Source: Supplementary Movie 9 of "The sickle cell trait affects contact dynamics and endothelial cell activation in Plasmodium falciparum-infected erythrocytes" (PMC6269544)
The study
The authors pass red blood cells infected with the malaria parasite Plasmodium falciparum (strain FCR3, selected for binding to endothelium) over a confluent layer of human dermal microvascular endothelial cells in a flow chamber. They compare normal (HbAA) with sickle cell trait (HbAS) red cells, at the trophozoite and schizont stages of the parasite.

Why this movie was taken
It is an example of an HbAA red cell infected with a trophozoite (26 ± 6 h after invasion), used for single-cell tracking of speed and brightness. Infected cells carry the DNA dye SYBR Green, which marks the parasite nucleus, off-centre in the red cell; no endothelial label is described. Focus is at the top of the endothelial layer, so a spot's brightness reports the parasite's height relative to that plane. Single-panel widefield fluorescence, 40× objective, wall shear stress 0.03 Pa. The methods give 0.033 s between frames, so 151 frames would be about 5 s; no clock is printed. Scale bar 20 µm. Which spot was tracked is not marked.

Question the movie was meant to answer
How does an infected HbAA red cell at the trophozoite stage move over endothelium under flow, and do its speed and brightness change with time?

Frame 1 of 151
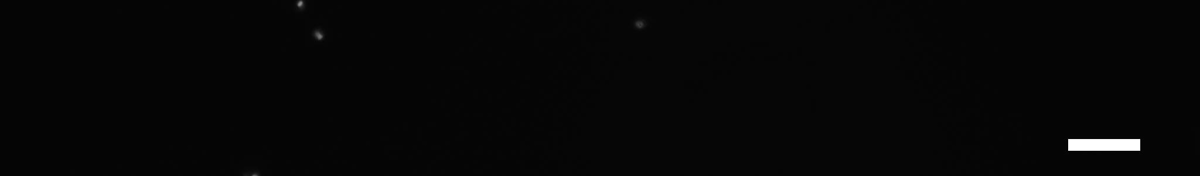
A trophozoite-stage *P. falciparum* has remodelled its host red cell so that the cell can stick to vessel walls. From other work, the parasite exports the adhesin PfEMP1 to knobs on the red cell membrane, where it binds endothelial receptors, on dermal microvascular cells chiefly CD36 and often ICAM-1. Binding keeps the parasite out of the spleen. Flow at 0.03 Pa pushes the cell along and turns it, while bonds form at its leading contact and break at its trailing one, so speed reports the balance between shear and adhesion. A trophozoite-infected cell is known to keep some of its discoid shape, and its off-centre parasite should rise and fall if the cell flips, which the SYBR Green brightness can reveal.

Here at least three infected cells are in view, plus one cut off at the border, each seen only as a compact parasite nucleus 2–3 µm across; the red cell bodies and endothelium are unlabelled. Two parasites lie about 10 µm apart and glow more strongly than a third roughly 90 µm away, which probably sits farther from the focal plane, though DNA content could also differ. The nearer one is slightly elongated, from its own shape or from motion during exposure. One frame cannot show whether any cell is bound, rolling or flipping.

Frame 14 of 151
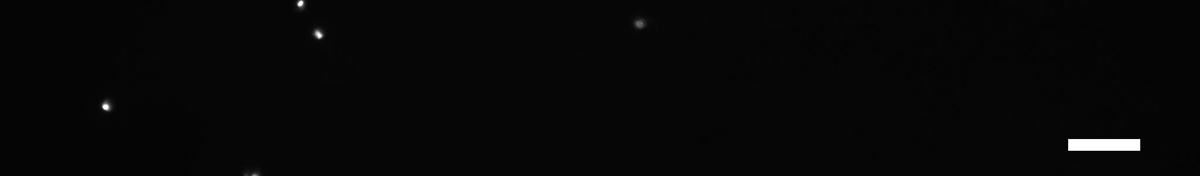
A new infected red cell has arrived on the flow, and within about 0.15 s its parasite goes from a blurred patch 6–7 µm wide to a sharp, bright nucleus, so it has moved into the focal plane near the endothelial surface. Either the whole cell sank toward the endothelium or it turned and carried its off-centre parasite down. It moves at roughly 90 µm/s while blurred, then slows smoothly to just under 60 µm/s once sharp. Losing about a third of its speed fits a cell, or a parasite within it, reaching slower fluid near the wall. At 0.03 Pa, a cell skimming the surface without bonds could travel nearly this fast, so PfEMP1 adhesion is not yet shown.

The other infected cells stay put under the same flow, so they are probably firmly bound. The elongation of the nearer one noted earlier is therefore not motion blur. Their simultaneous brightening at frame 4 is an illumination or display step, not a height change; they then stay steady while the newcomer sharpens. The newcomer first shows at that same step, already inside the view, so a short gap in the recording is possible and its moment of entry is uncertain.

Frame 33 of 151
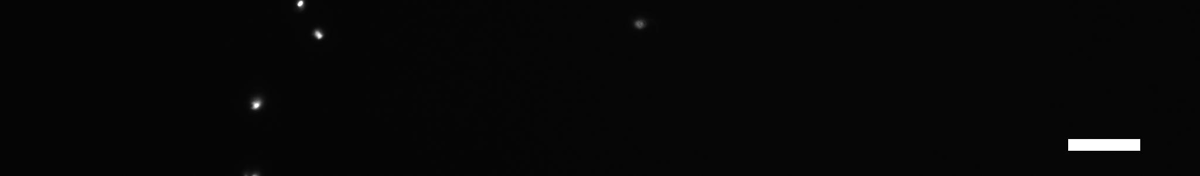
The moving infected red cell is most likely flipping as it travels, carrying its off-centre parasite up from the endothelium and back down. The parasite is sharp until about frame 17, then spreads into a dim patch by frames 23–27 and tightens again by frame 33. The bound neighbours stay in place and nearly steady, so focus and illumination did not cause this.

The parasite's speed follows the cycle: about 55 µm/s when sharp, 70–75 µm/s when most blurred, then nearer 60 µm/s as it sharpens. Rotation predicts this, because the top of a flipping cell moves forward faster than its centre and the bottom more slowly. The earlier slowing therefore need not mean that the whole cell sank, although bobbing is not excluded.

From one sharpening to the next takes roughly 0.8 s and covers about 55 µm, some twice a red cell's circumference (about 25 µm). If the parasite sits near the rim, that is a full turn; if it lies nearer the middle, it could be half a turn, because a disc's centre also rises each time the cell stands on edge. Either way the cell is probably slipping as it turns, so firm PfEMP1 adhesion remains unproven.

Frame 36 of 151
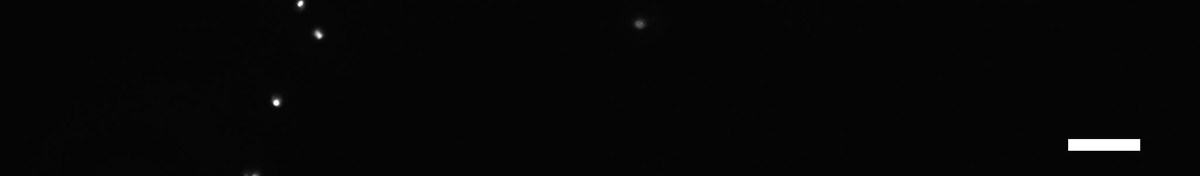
The infected red cell has brought its parasite back to the endothelial surface, completing the return to the low part of its flip. SYBR Green tightens from a lopsided smear into a round nucleus about 2 µm wide by frame 34–35, then stays sharp through frame 36. The parasite now advances steadily at about 55 µm/s, down from about 60 µm/s as it sharpened and matching its speed in the previous sharp phase. That repeat supports rotation, in which the underside of the cell lags its centre, but one more cycle would be better evidence. Had PfEMP1 bonds gripped firmly, the contact side should have nearly stopped, so at most they act as weak, short-lived brakes.

A faint haze persists on one flank of the nucleus, across the flow. The stationary parasites have a similar haze on the same flank, so it is probably largely optical and says little about how this parasite is tilted. The neighbouring infected cells remain in place.

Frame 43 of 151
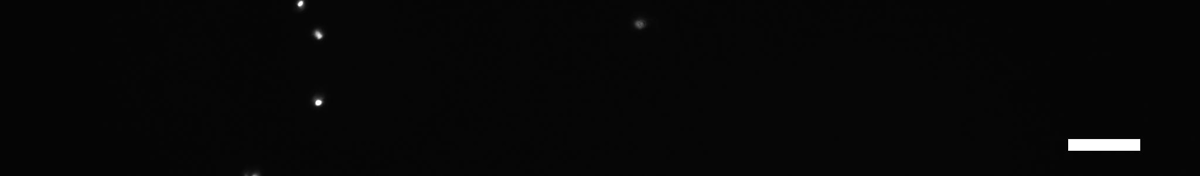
The infected red cell is still in the low part of its flip, sliding along the endothelium with its parasite held near the surface. The SYBR Green-stained nucleus stays sharp throughout and advances an even 1.7 µm or so per frame. That is about 50 µm/s, marginally slower than the 55 µm/s noted before, a difference close to measurement error. The even motion shows no stop-and-go grip, so any PfEMP1 bonds must break within a frame or act only as faint drag.

The sharp phase has now lasted about 0.3 s, much as long as the previous one. A disc tumbling in shear turns unevenly, lingering when flat and flipping quickly when edge-on, so the cell may be lying nearly flat each time its parasite stays low.

By frames 42–43 the nucleus becomes slightly oval and oblique, perhaps because it is beginning to turn, but it has not yet lifted out of focus. The bound cells stay put as it passes about 19 µm to their side.

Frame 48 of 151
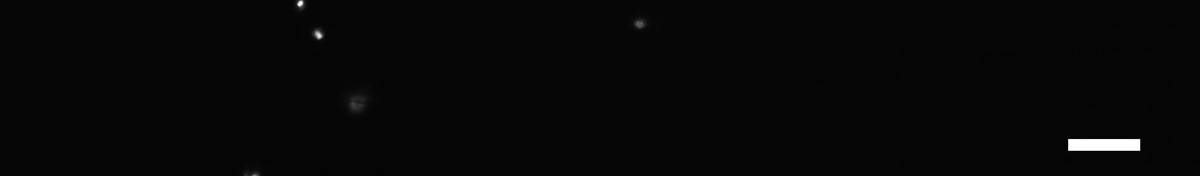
The infected red cell turns again and lifts its parasite away from the endothelial surface, giving the second cycle that the flipping idea needed. The SYBR Green nucleus is still compact in frame 44, dims in 45–46 and spreads into a faint patch about 5 µm wide by 48, while the bound parasites keep their brightness and position. As it blurs, it speeds up from about 60 to about 75 µm/s, as expected if the parasite is carried over the top of a rotating cell. Lift-off of the whole cell into faster fluid would look similar but is less likely to recur this way.

The two liftings are about 0.9 s apart, close to the 0.8 s between the first two sharpenings. So far the turn repeats at a steady interval and with low phases of similar length, as rotation in a steady shear would give; brief PfEMP1 bonds are not needed to explain it.

A dark line along the flow splits the blurred patch, perhaps the red cell's edge or a fold bending light from the parasite.

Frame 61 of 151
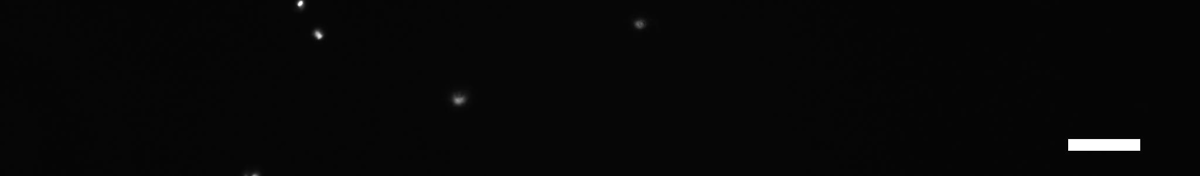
The infected red cell carries its parasite over the top of the flip and only part of the way back down toward the endothelium. The SYBR Green signal is faintest and about 6 µm wide through frames 50–52, draws together by frame 55, and by frames 59–61 is a brighter, notched nucleus, still clearly hazier than in the last low phase.

The parasite's speed again falls as it descends: about 75 µm/s while blurred, about 60 as it tightens, then about 55. This repeat strengthens the case for flipping over a single lift-off. However, the parasite has already slowed to its low-phase speed without becoming sharp, so uneven rotation, a tilted cell or slight contact drag, perhaps from PfEMP1 bonds, may add to the slowing. There is still no arrest.

The dark line shifts from the middle of the patch to one flank, then gives way to a notch on the other. These changes probably come from the red cell's edge or folds turning relative to the parasite, although its pigment crystal could contribute. The bound neighbours do not move.

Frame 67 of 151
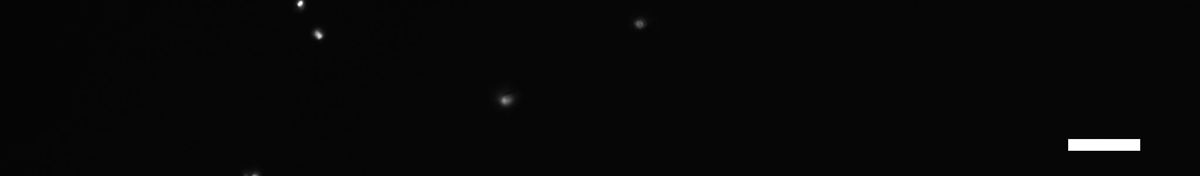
The infected red cell starts to speed up again before it has brought its parasite fully back to the endothelium. The SYBR Green signal softens slightly around frames 63–64, showing a faint dark centre, then tightens by frames 66–67, but never regains the sharp nucleus of the last low phase. The parasite therefore probably stays at an intermediate height, because the cell is wobbling or tilted, or because the whole cell now rides a little higher.

Its speed rises from about 55 to about 65 µm/s, then to above 70 in the last two frames, even as the signal tightens. Simple flipping predicts slowing there, so the link between height and speed loosens, though the shifting bright spot adds error. The slowest point, near frame 59, came about 0.7 s after the one before, so the cell is probably still turning at its usual rate while its parasite swings through a smaller height. Faster travel without arrest argues against PfEMP1 bonds gaining hold.

A dark cleft swings from across the flow toward its direction, suggesting that the cell is also changing its tilt. The bound cells remain in place.

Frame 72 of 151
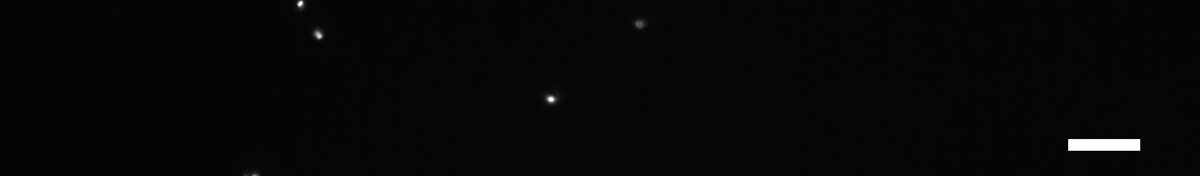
The infected red cell brings its parasite fully into the focal plane while still travelling fast, which breaks the simple link between height and speed. Between frames 68 and 72 the SYBR Green signal loses its dark cleft and condenses from a patch 3–4 µm wide into a bright nucleus about 2 µm across. Yet the parasite holds roughly 70–80 µm/s, against 50–55 in earlier sharp phases, so PfEMP1 bonds are not visibly braking it.

Blur can mean above or below focus. The slow, hazy parasite of frames 59–61 may therefore have been below the plane, perhaps over a dip between endothelial cells, and is now rising through it on the fast half of a flip. If so, my earlier reading of an intermediate, higher position was wrong. Alternatively, the parasite is descending and has yet to slow. Prompt blurring at high speed would favour the first; slowing while sharp, the second. The bound cells stay put and steady.

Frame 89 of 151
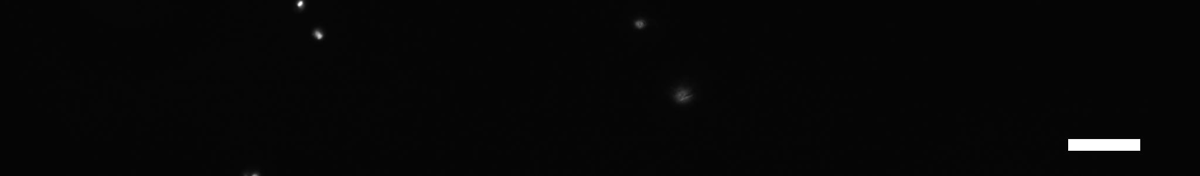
The infected red cell carries its parasite through another low pass near the endothelium and then lifts it away, a further cycle that supports flipping. The SYBR Green nucleus stays bright through frames 72–81 (about 0.3 s), dims by 83 and is a faint, streaked patch 5–6 µm wide by 89, while the bound cells stay in place and in focus. The parasite slows from about 70 to 60 µm/s while sharp, then regains about 70 as it blurs. By the test set earlier, this favours a descent that had yet to slow, and weakens the dip idea.

Its slowest speed is now about 60 µm/s, against 50–55 in earlier low phases. This lift-off comes about 1.2 s after the last clear one, against 0.9 s before, but the speed dipped and rose once in between, around frames 59 and 70. The partial tightening near frame 60 was therefore probably a turn too, with the parasite not reaching its lowest position. From that dip in speed to the present one takes about 0.7 s, so the cell is not turning less often. PfEMP1 bonds show no sign of strengthening.

A notch moves from the trailing to the leading flank between frames 75 and 81, consistent with the red cell turning around its parasite.

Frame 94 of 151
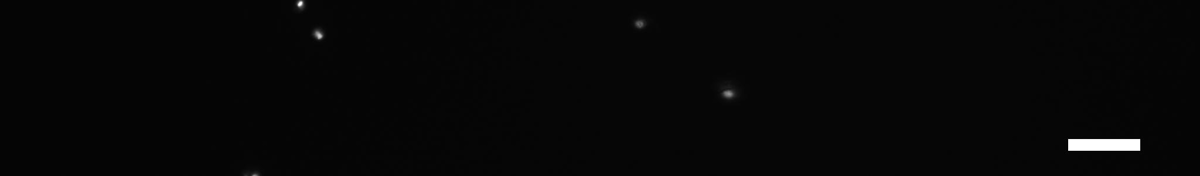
The infected red cell swings its parasite back down toward the endothelium, closing another cycle of the flip. The SYBR Green signal stays a dim patch through frames 89–91, gathers in 92–93 and by 94 is a compact nucleus about 3 µm long, while the bound cells hold steady.

The parasite keeps to about 75–80 µm/s throughout, so, as in the last descent, it comes into focus before slowing. PfEMP1 bonds are not visibly braking it.

The dark line drifts across the patch to one flank, leaving the bright nucleus on one side and faint haze on the other. Earlier descents showed a similar shift or one-sided haze, which suggests a fixed feature of the cell, perhaps a fold or rim, turning with the parasite, although part of the haze is probably optical.

This descent follows the last by about 0.75 s, close to the usual interval, so the turning keeps its pace. The cell covers about 50 µm in that time, so it still slips.

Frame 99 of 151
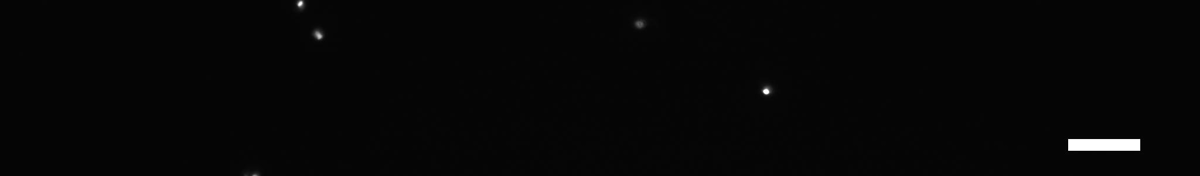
The infected red cell brings its parasite into the low part of the flip, and this time the slowing follows at once. The SYBR Green nucleus condenses from an oval patch about 3 µm long into a bright spot about 2 µm wide by frame 97. The parasite holds about 70 µm/s through frame 96, then slows steadily to between 55 and 60 by 99. Sharpening before slowing fits a parasite still descending through the depth of focus, especially as saturated brightness would hide its last movement toward the endothelium.

The faint haze shifts slightly from the nucleus's trailing side toward its leading side. If it comes from material above the parasite, that is the direction expected in a cell rolling forward with the flow, but the shift is under half a micrometre and part of the haze is probably optical.

The speed falls below the 60 µm/s minimum of the last low pass, so that faster pass did not mark a lasting loss of contact. Slowing is smooth, without arrest, so rotation alone can explain it; brief PfEMP1 bonds remain possible but unproven. The bound cells stay put.

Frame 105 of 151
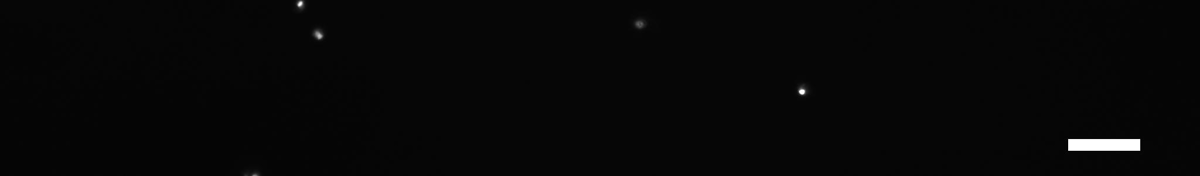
The infected red cell is passing through the low part of its flip, with its parasite held close to the endothelium. The SYBR Green nucleus stays compact and bright through all six steps, and the parasite's slowing ends in an even glide: about 53 µm/s in the first step, then close to 50 µm/s. A level minimum, rather than a brief dip, suits a disc that turns slowly while lying nearly flat, although a light, continuous drag from short-lived PfEMP1 bonds would look the same. No step shows the cell catching or stopping.

This speed matches the low phase around frames 36–43, about 2 s earlier. The faster pass at frames 72–81 therefore looks like variation between turns, not a lasting loss of contact, and adhesion shows no steady build-up either.

The faint haze stays on the nucleus's leading flank and weakens by frame 105, so it does not clearly continue the forward sweep noted before. The bound cells stay put.

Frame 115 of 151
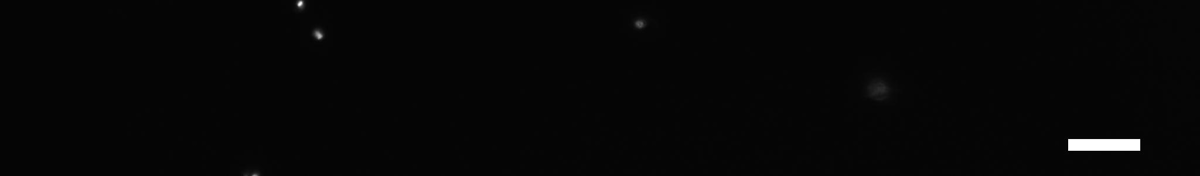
The infected red cell turns over again, lifting its parasite away from the endothelium after a low phase of about 0.4 s. The SYBR Green nucleus loses its bright core by frames 107–108 and spreads into a dim patch about 6 µm wide by 115, while the bound cells keep their place and nearly their brightness. The parasite leaves the low phase at 50–55 µm/s and gains speed smoothly, to about 65 and then 70–75 µm/s. Blurring starts slightly before the speeding up, as expected if a small rise already takes it out of focus. Nothing resembles the sudden jump of a cell torn from firm PfEMP1 bonds.

This lift-off follows the last by about 0.8 s and 50 µm, so the cell still slips as it turns. Counting the partial turn near frame 63, lift-offs have come every 0.6–0.9 s without clear slowing. The dips in speed are steadier, every 0.7–0.8 s, so the turning rate varies less than the height that the parasite reaches.

The blur passes through a ring with a dark arc before turning mottled, so some of the dark lines I attributed to folds may be defocus patterns.

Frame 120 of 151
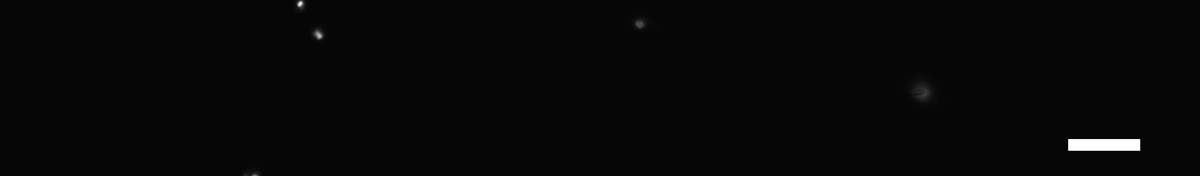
The infected red cell carries its parasite over the top of the flip and just starts to bring it back down. The SYBR Green signal stays a dim patch about 6 µm wide through frames 115–118, then shrinks to roughly 5 µm and brightens a little by 120, while the bound cells do not change. The parasite holds an even 70–75 µm/s, the same ceiling as in most earlier high phases, with no sign of a PfEMP1 bond catching the cell.

A dark line roughly along the flow sharpens around frame 117 and then travels with the cell, slightly to one side of the patch. It is much narrower than the blurred parasite, so it is probably a feature nearer focus, such as a red cell rim or fold bending the parasite's light, although the pigment crystal is not excluded. Its return in another high phase favours a fixed feature of the cell and weakens my suggestion that such lines are only defocus patterns.

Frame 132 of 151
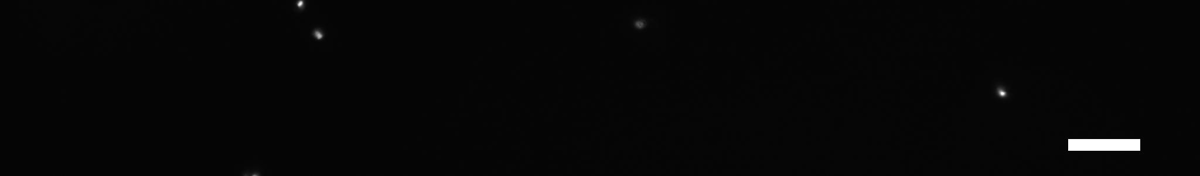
The infected red cell brings its parasite down to the endothelium for another low pass and, by the end, is probably starting to turn it up again. The SYBR Green signal gathers around frame 122, is a compact, bright nucleus from 124 to 130, then dims and becomes oblique at 132, while the bound cells do not change. The parasite slows from about 60–65 µm/s as it sharpens to just over 50 while sharp, then picks up to roughly 55–60 in the last step.

Slowing and sharpening coincide here, whereas in the last two descents the parasite sharpened first, so that lag is not a fixed part of the turn; tilt or the cell's height may vary.

If 132 marks lift-off, it follows the last by about 0.8 s and 50 µm, within the earlier range. The minimum speed matches earlier slow passes and nothing arrests, so PfEMP1 adhesion shows no build-up over about 4 s. The dark line becomes a trailing notch and vanishes in focus, leaving its origin unresolved.

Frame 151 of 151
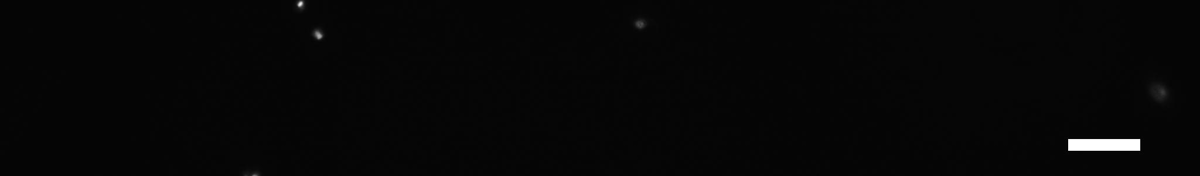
The infected red cell flips over again, which confirms that frame 132 marked lift-off, and then starts to bring its parasite back down. The compact SYBR Green nucleus has spread by frame 135 and is a mottled patch 7–8 µm wide at 138–141, wider than in earlier high phases. By 148–151 it contracts and brightens but stays hazy.

The parasite's speed climbs from about 60 to an even 80 µm/s, held for about 0.25 s, then returns to about 60 while still blurred. The wider, longer blur suggests that it rose higher, and the slightly faster plateau fits that, perhaps because the disc stood more upright or the whole cell lifted slightly. It is still slower than the roughly 90 µm/s at which the cell first appeared, so it has not gone back into faster fluid than it came from.

Over nearly 5 s, this HbAA cell flips while slipping, with brightness and speed fluctuating in opposition. The dips in speed come every 0.7–0.9 s; the height reached varies more. After its first half second it neither slows progressively nor stops. The stationary parasites have faded by about 40%, and this one by about 30% when in focus, so the slow fall in brightness is most likely SYBR Green bleaching, not a change in height. Shear and rotation can explain the motion; brief PfEMP1 bonds remain possible, but only the stationary neighbours look firmly attached.

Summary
P. falciparum* makes its host red cell sticky by placing PfEMP1 on membrane knobs (known from other work). Shear pushes and turns the cell, while any bonds to endothelium resist at the contact. Here, one infected HbAA cell appears at about 0.1 s and crosses the endothelium until about 5 s, averaging roughly 65 µm/s. It appears at about 90 µm/s and slows to just under 60 within 0.4 s; after that its speed only cycles. Its off-centre parasite, marked by SYBR Green, repeatedly comes into focus near the endothelium and blurs again, most simply because the cell is flipping. It lifts at about 0.6, 1.5, 2.7, 3.5 and 4.3 s, with a weaker, partial turn near 2 s. The parasite usually moves at 50–60 µm/s when low and 70–80 µm/s when high, as expected if the top of a turning cell outruns its underside. Each cycle covers about 40–55 µm, more than a red cell's circumference, so the cell slips. Other infected cells stay in place throughout and are probably firmly bound.

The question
Largely answered for this cell. It probably flips while slipping, and its speed rises as its parasite blurs (correlation with blur width about 0.8, with no clear delay overall). Speed dips come every 0.7–0.9 s, without lasting change: mean speed is about 69, 65 and 66 µm/s over frames 43–72, 72–105 and 105–151. Brightness also drifts down, by about 30% in focus, but stationary parasites fade by about 40%, so bleaching explains it. Frames 36–48 and 105–120 show the cycle best, low and slow, then high and fast. Frames 67–72 and 89–96 are exceptions, with the parasite sharpening before it slows. The red cell outline is invisible here, but the paper's phase-contrast movie of another HbAA trophozoite-infected cell shows the disc turning from flat to edge-on every 21–28 frames, similar to the 20–26 frames between speed dips here. That supports flipping, but it also means that one bright–dim cycle could be half a turn. A schizont-infected HbAA cell (Movie 10) shows no comparable link between speed and blur. PfEMP1 braking is not demonstrated. One cell over 5 s cannot represent all HbAA cells: the one in Movie 1 flips at a similar rhythm but slows from about 90 to 63 µm/s as it crosses. The only moving cell is presumably the tracked one.

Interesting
First, the cell moves about twice as far per cycle as rolling without slip would allow for a full turn, and about four times as far if a cycle is half a turn. Its contact may be short-lived bonds or only fluid; near 0.03 Pa, an unattached disc should tumble at a broadly similar rate. In the authors' simulation an adhering disc nearly stops each time it lies flat, whereas this cell never falls below about 50 µm/s, and on cells expressing CD36, infected cells at higher shear stress rolled at less than 1 µm/s (PMC7066226). Both suggest little grip here. I am fairly sure of the slip, not its cause. Blocking CD36 or PfEMP1, or imaging the membrane from the side, would test this.

Second, stationary and fast-moving infected cells coexist within tens of micrometres. They may differ in PfEMP1 display or parasite age, or the endothelium may be patchy in its receptors: other work found rolling on CD36 but stationary binding on ICAM-1 (PMC7066226). The coexistence is clear, but firm binding is probable, not proven. Staining PfEMP1, CD36 and ICAM-1 after tracking, and raising shear stepwise, would help.

Third, the rhythm of speed is fairly even, but the height reached is not: the parasite stays hazy near frames 56–70 and blurs most widely at frames 138–141. Wobble of a disc whose axis tilts is my first guess, with local receptor patches or endothelial relief as alternatives; confidence is low. Several cells tracked along the same path should falter at the same places only if the surface is responsible.

